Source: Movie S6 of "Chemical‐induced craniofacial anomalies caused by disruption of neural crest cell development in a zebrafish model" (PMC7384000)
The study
The authors expose wild-type zebrafish embryos (RIKEN WT) to 12 chemicals known as teratogens in mammals, and examine the head skeleton, eyes, otic vesicles, heart and gene expression. Dechorionated embryos are placed in the test solution from 4 hours post fertilization (hpf), with the solution replaced daily.

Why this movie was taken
It is one of a set of heart recordings, one per condition, including untreated and DMSO controls. This embryo was treated with valproic acid (VPA; 30 µM in the exposure experiments) and filmed live at 72 hpf. For this set, embryos were embedded in 3% methylcellulose and recorded under a stereomicroscope. It is a single bright-field view with no fluorescent marker; colours are not reporters. The zebrafish heart has two chambers, an atrium and a ventricle. The authors used such movies to measure chamber size at maximum diastole and to count beats in a 10 s window. No clock or scale bar is printed; the frame interval is not stated, and many frames are duplicates.

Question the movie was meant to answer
What do the heart's shape, size and beating look like in an embryo exposed to VPA?

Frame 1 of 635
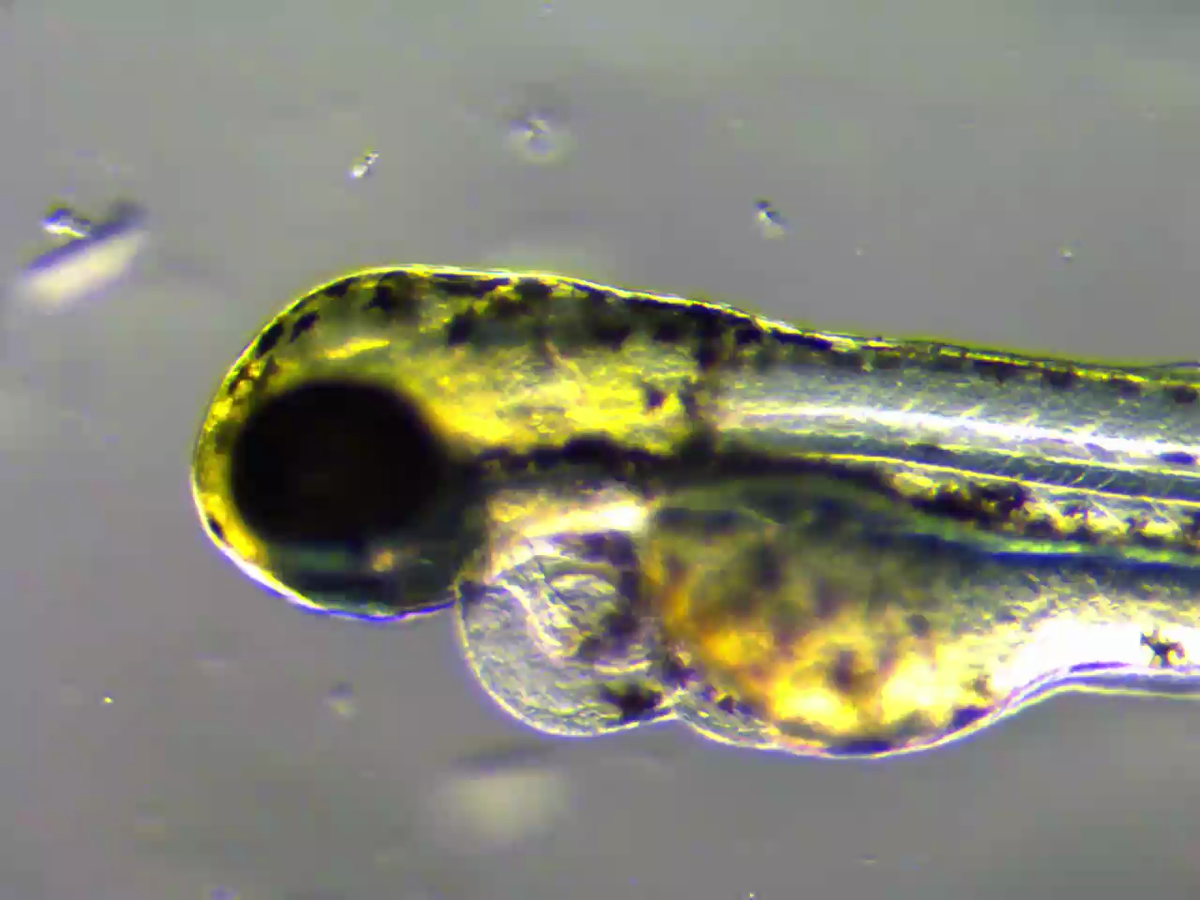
The system is the two-chambered heart of a 72 hpf zebrafish embryo, seen from the side and lying in its pericardial cavity between head and yolk. Normally, venous blood returns across the yolk into the atrium, passes the atrioventricular canal into the ventricle, and leaves through the outflow tract toward the gill arches. By this age, looping has usually brought the chambers nearly side by side in a snug pericardium. Valproic acid inhibits histone deacetylases, among other targets, so exposure from 4 hpf could disturb gene programmes throughout heart formation; the recording tests whether shape, chamber size and beating are altered.

This embryo already has marked pericardial oedema: clear fluid distends the sac into a bulge about as wide as the eye, whereas the study's untreated and DMSO embryos have only a shallow contour there. The heart occupies the dorsal and yolk-facing part of the sac. The cardiac walls form a narrow, oblique band beside a rounder profile, probably ventricle and atrium respectively, suggesting a stretched or incompletely looped heart, though motion is needed to assign them. The oedema may reflect weak pumping, leaky vessels or failed fluid balance, and could itself pull the heart out of shape. No haemoglobin-coloured blood shows in the heart or at its inlet, although it is plain in both control recordings, so few red cells may be circulating. The yolk is large and no lower jaw protrudes, so development may also be delayed. One still cannot establish rhythm, rate or blood flow.

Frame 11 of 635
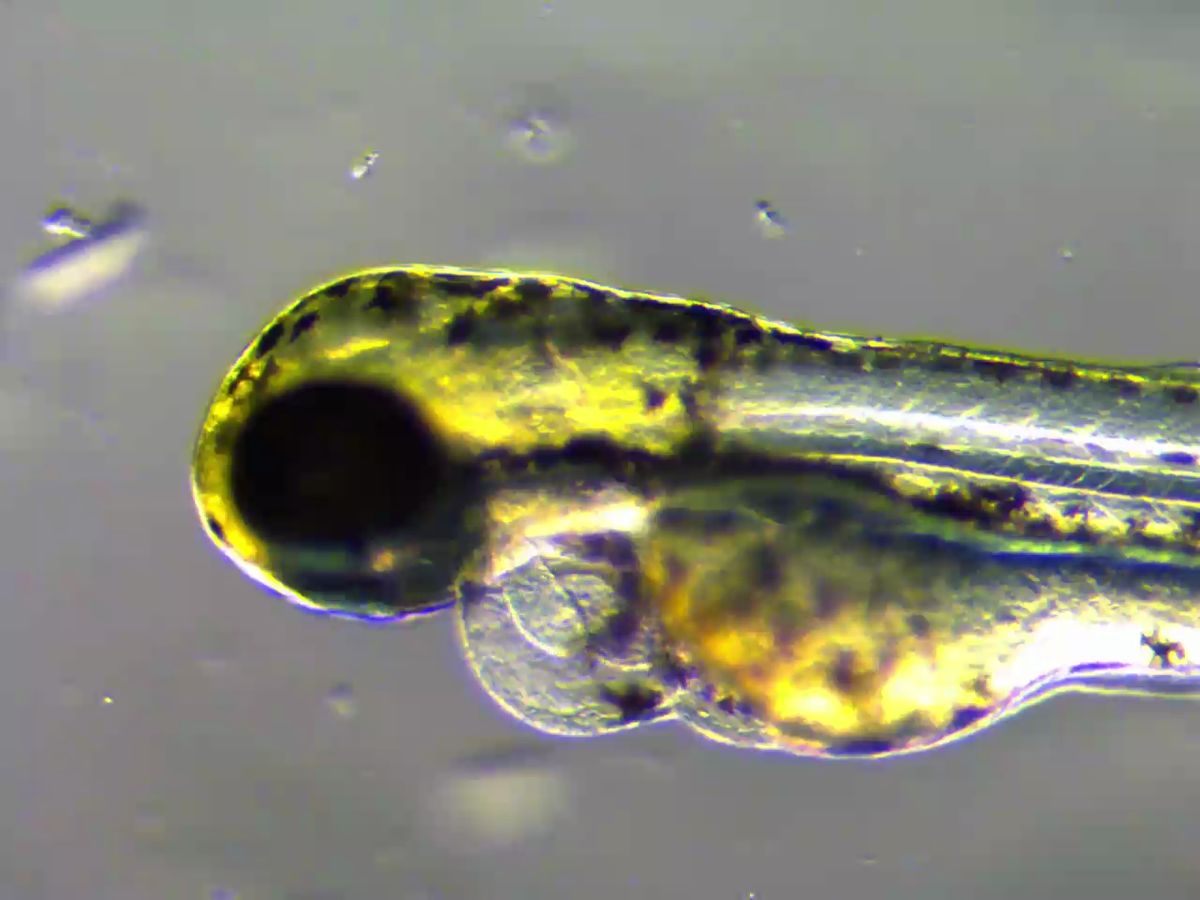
The heart is beating, and its two chambers work in opposite phase, so conduction from atrium to ventricle is at least partly intact. The head-side chamber opens from the narrow, wrinkled band of frame 1 into a broad, smooth-walled oval bulging into the oedema fluid. As it opens, the yolk-side chamber crumples and shrinks, then rounds out again while its neighbour is still broad. This fits an atrium emptying across the atrioventricular canal into a relaxing ventricle, then refilling from venous return. By the current frame the ventricle's tip has drawn back and its outline has narrowed a little, so its next systole has probably begun.

This supports the earlier chamber assignment but corrects the shape reading: the narrow band was a contracted ventricle, not a permanently stretched tube, and the chambers lie beside each other, so looping has at least partly occurred. The pericardium stays distended, so oedema coexists with vigorous wall motion; forward blood flow is still unproven.

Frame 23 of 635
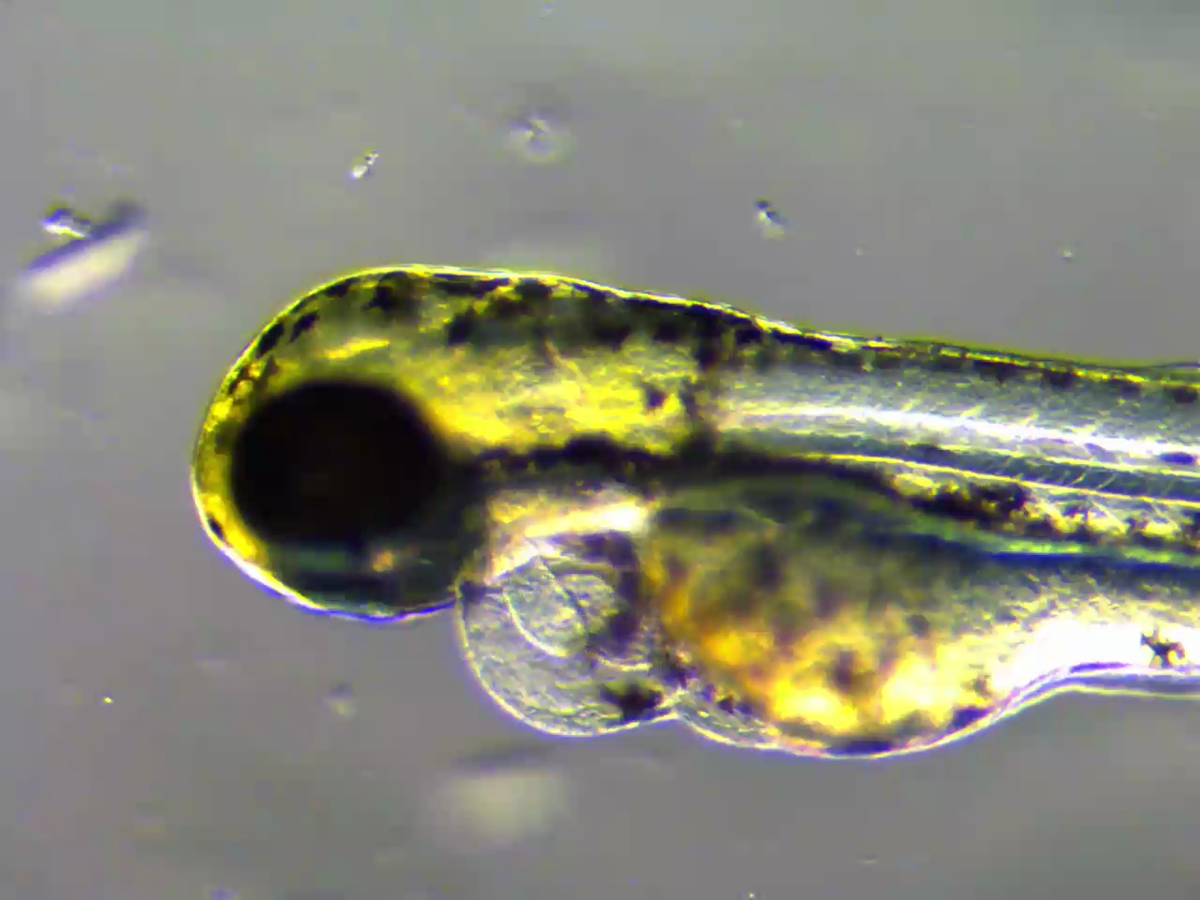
The heart does not visibly move on over this interval. The ventricle keeps its broad, smooth outline, the atrium stays rounded behind it, and the oedematous pericardium is unchanged. The whole picture is held still, surroundings included, so this is a repeated image and can't be read as a pause between beats, a conduction block or a slow rate.

The held moment lies early in ventricular systole: the tip has already drawn back from its fullest position a few frames earlier, and the atrium has already rounded out again. It still shows the ventricle occupying only a small part of the fluid-filled sac even when nearly full, so the pericardial swelling is not simply caused by an enlarged heart. Whether valproic acid has made the ventricle itself small would need measurement against controls.

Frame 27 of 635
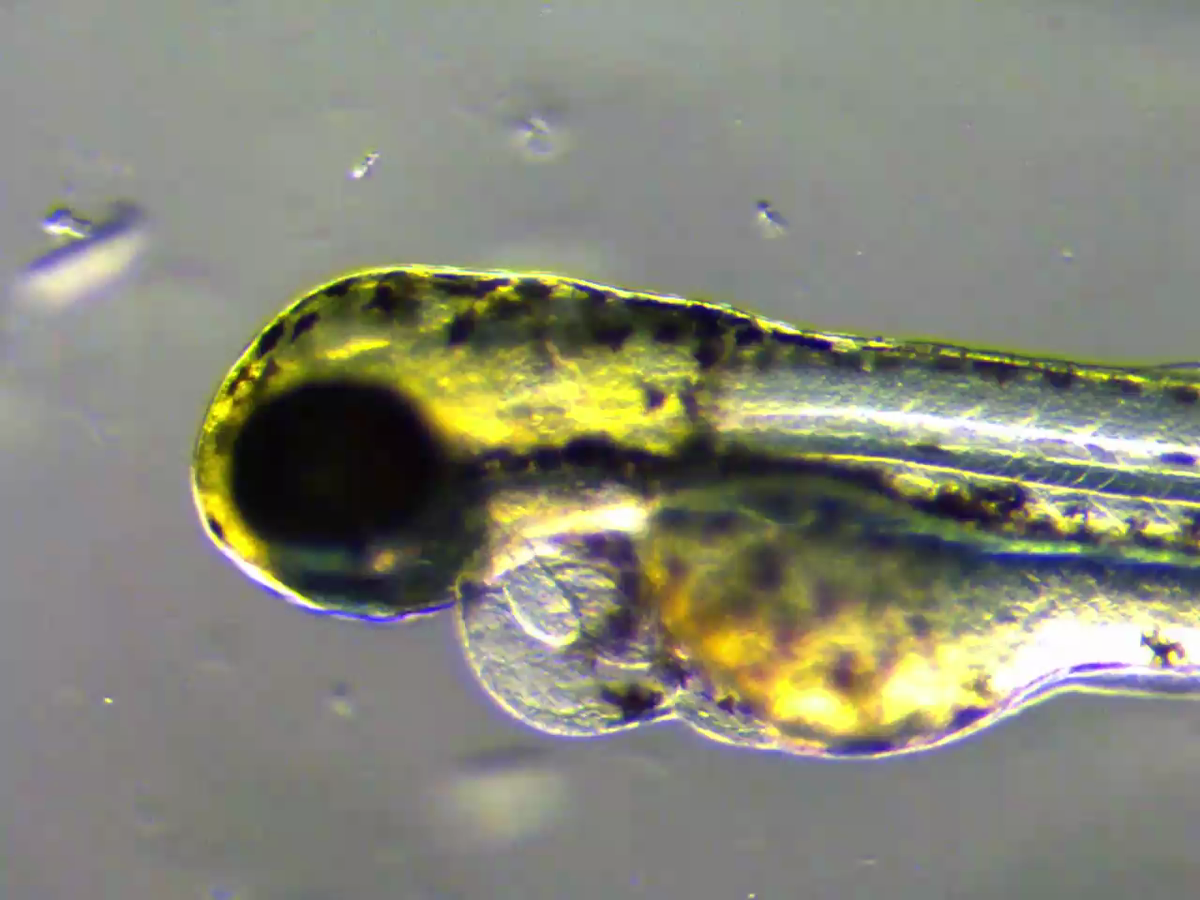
The ventricle has now moved further into systole: its broad oval has tightened into a narrower, shorter one, and its free tip has drawn back toward the outflow end. Most of the inward movement is on the side facing the atrium, while the wall facing the oedema fluid shifts less. The rim near the tip looks thicker and brighter, as expected if cardiomyocytes shorten and thicken around a shrinking lumen, although altered light refraction at a steeper wall could add to this.

The atrium broadens slightly against the retreating ventricle, so the chambers again change in opposite directions, probably because the atrium is relaxing and refilling from the veins. This fits frame 23 being a moment of early systole held as a still image. The myocardium of this valproic acid-exposed embryo can therefore still contract despite the oedema. Contraction is incomplete here, and ejection into the outflow tract or leakage back into the atrium cannot be resolved.

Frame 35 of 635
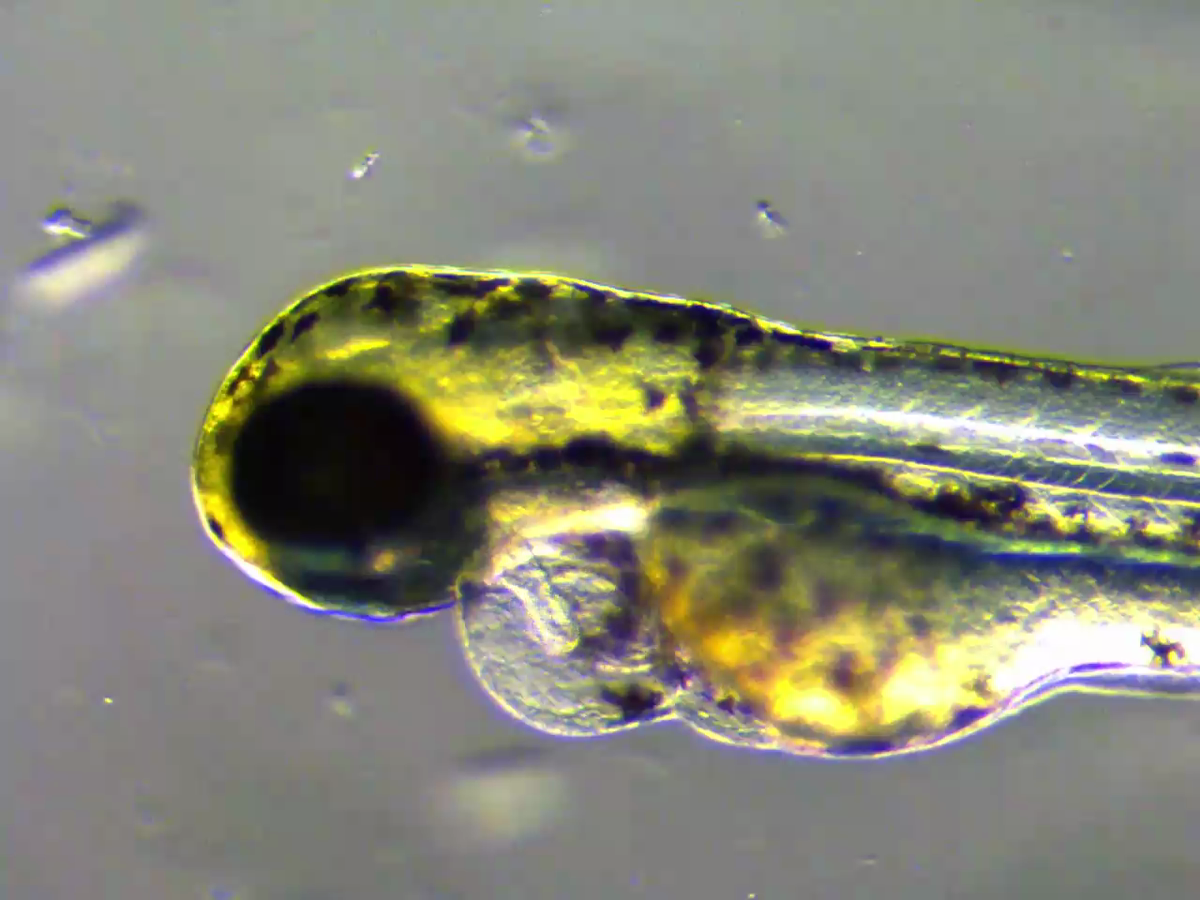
The ventricle completes most of its systole, closing from a narrow oval into a thin, wrinkled band whose opposing walls almost meet, so little lumen seems to remain in this view. The oedema-facing wall, which had lagged at frame 27, now flattens and swings in toward the atrium, while the tip barely shortens further. This late emptying therefore comes mainly from narrowing, probably as cardiomyocytes shorten around the chamber and their thickening wall buckles.

The atrium stays broad, and faint folds near its venous inlet shift, consistent with refilling, although its outline is poorly resolved. The ventricle looks collapsed as in frame 1, but the phase differs: frame 1 came just before filling, whereas here the ventricle has only just closed, so the beat is not yet complete. The pericardial sac keeps its size: in this valproic acid-exposed embryo, strong ventricular narrowing and oedema coexist. This makes gross loss of contractility an unlikely cause of the swelling, but regurgitation or low stroke volume remains possible.

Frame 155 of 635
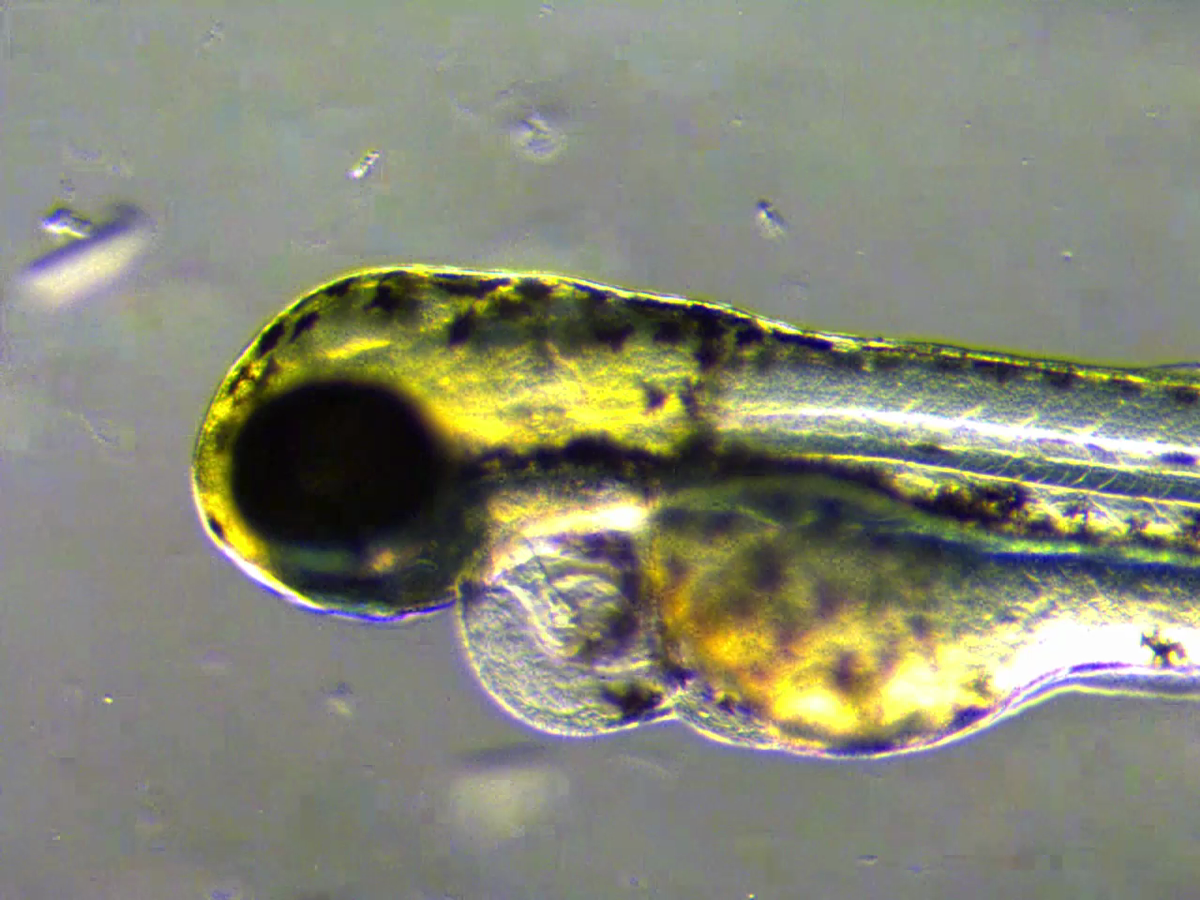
The heart keeps up a steady, repeating beat, with no visible lasting change in its chambers or in the pericardial oedema. The contraction at frame 35 and the latest one fit the same spacing of about 36 frames, so the pacemaker rhythm appears regular, although without the frame interval this gives no rate.

In the latest beat, the ventricle opens abruptly as the atrium shrinks, narrows through systole, then stays a collapsed, folded band while the atrium refills. Rapid filling therefore seems to depend on atrial contraction. That need not be abnormal: in adolescent and adult zebrafish too, the ventricle fills predominantly during atrial systole (PMC5278526). The atrium drives the ventricle one-to-one in this beat. The ventricle is fully open only briefly and spends longer collapsed.

Now the ventricle is just starting to lengthen and widen beside a full atrium. The unchanged oedema fits a sustained fluid imbalance in this valproic acid-exposed embryo, but its cause remains unresolved.

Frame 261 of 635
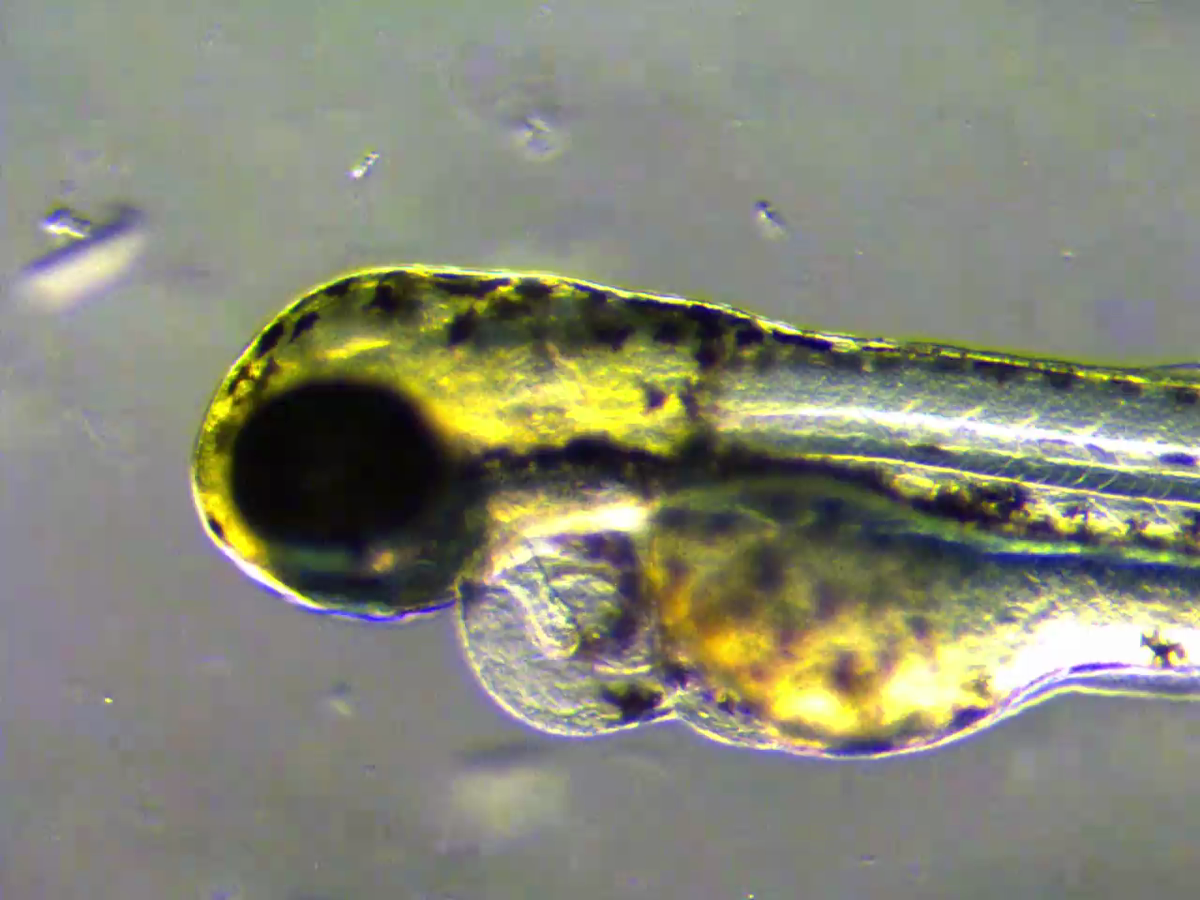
The heart holds the same rhythm and contraction pattern, with no visible lasting change in its chambers or in the oedematous pericardium. The current beat again repeats after about 36 frames, and its phase is slightly earlier than at frame 155, as expected about three beats on. The intervening beats are evenly spaced and each atrial emptying is paired with one ventricular filling, so a regular pacemaker with one-to-one conduction fits.

In this beat, the atrium shrinks as the ventricle balloons open, then refills while the ventricle narrows more gradually. The ventricle is full only briefly, which supports filling driven mainly by atrial contraction. Now it is still a slender, closed band with a rounded tip beside a full atrium, and filling has not begun. Duplicates make exact phase durations unreliable.

Because the ventricle still closes almost fully, this valproic acid-exposed heart shows no sign of tiring. A structural defect, small stroke volume or leaky vessels could still sustain the oedema; no blood stream is resolved to test output.

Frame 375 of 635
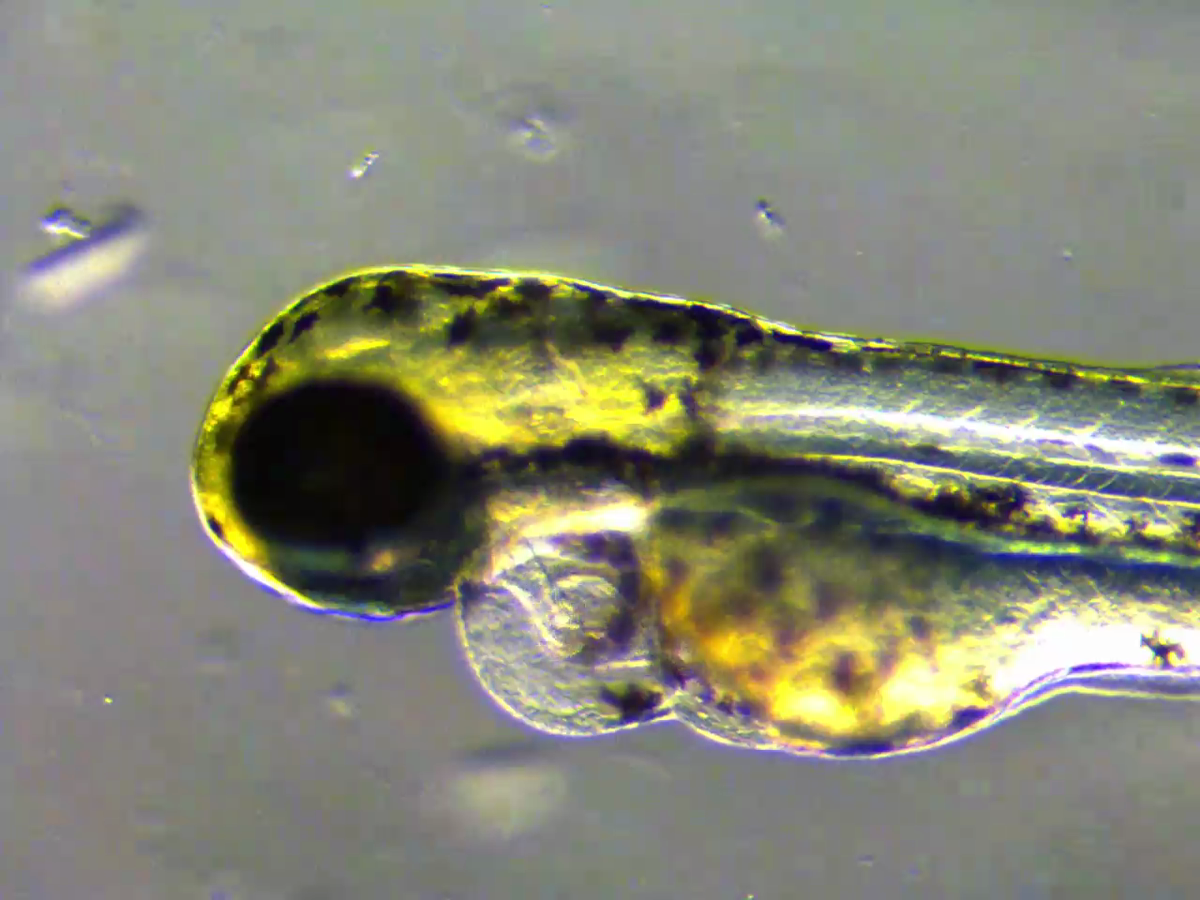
The atrium is starting its contraction, and the ventricle is just beginning to take in blood. The atrial outline draws into a tighter, rounder profile and the tissue near its venous inlet straightens. At the same time the ventricle's atrium-facing edge loosens from the folded band, while its oedema-facing wall has hardly moved outward.

This beat again takes about 36 frames: the ventricle balloons as the atrium shrinks, narrows progressively, then stays collapsed until the next atrial contraction. The present phase falls slightly later in the cycle than at frame 261, as expected from a steady pacemaker.

The order supports one-to-one atrioventricular conduction in this beat. The pericardial oedema persists unchanged. In this valproic acid-exposed embryo the rhythm is ordered but may be slow: one beat spans about 36 frames here against about 19 and 21 in the untreated and DMSO recordings. If all were filmed at one frame interval, this heart beats at little more than half their rate, in line with the lower heart rates pooled from other valproic acid studies (PMC11678182).

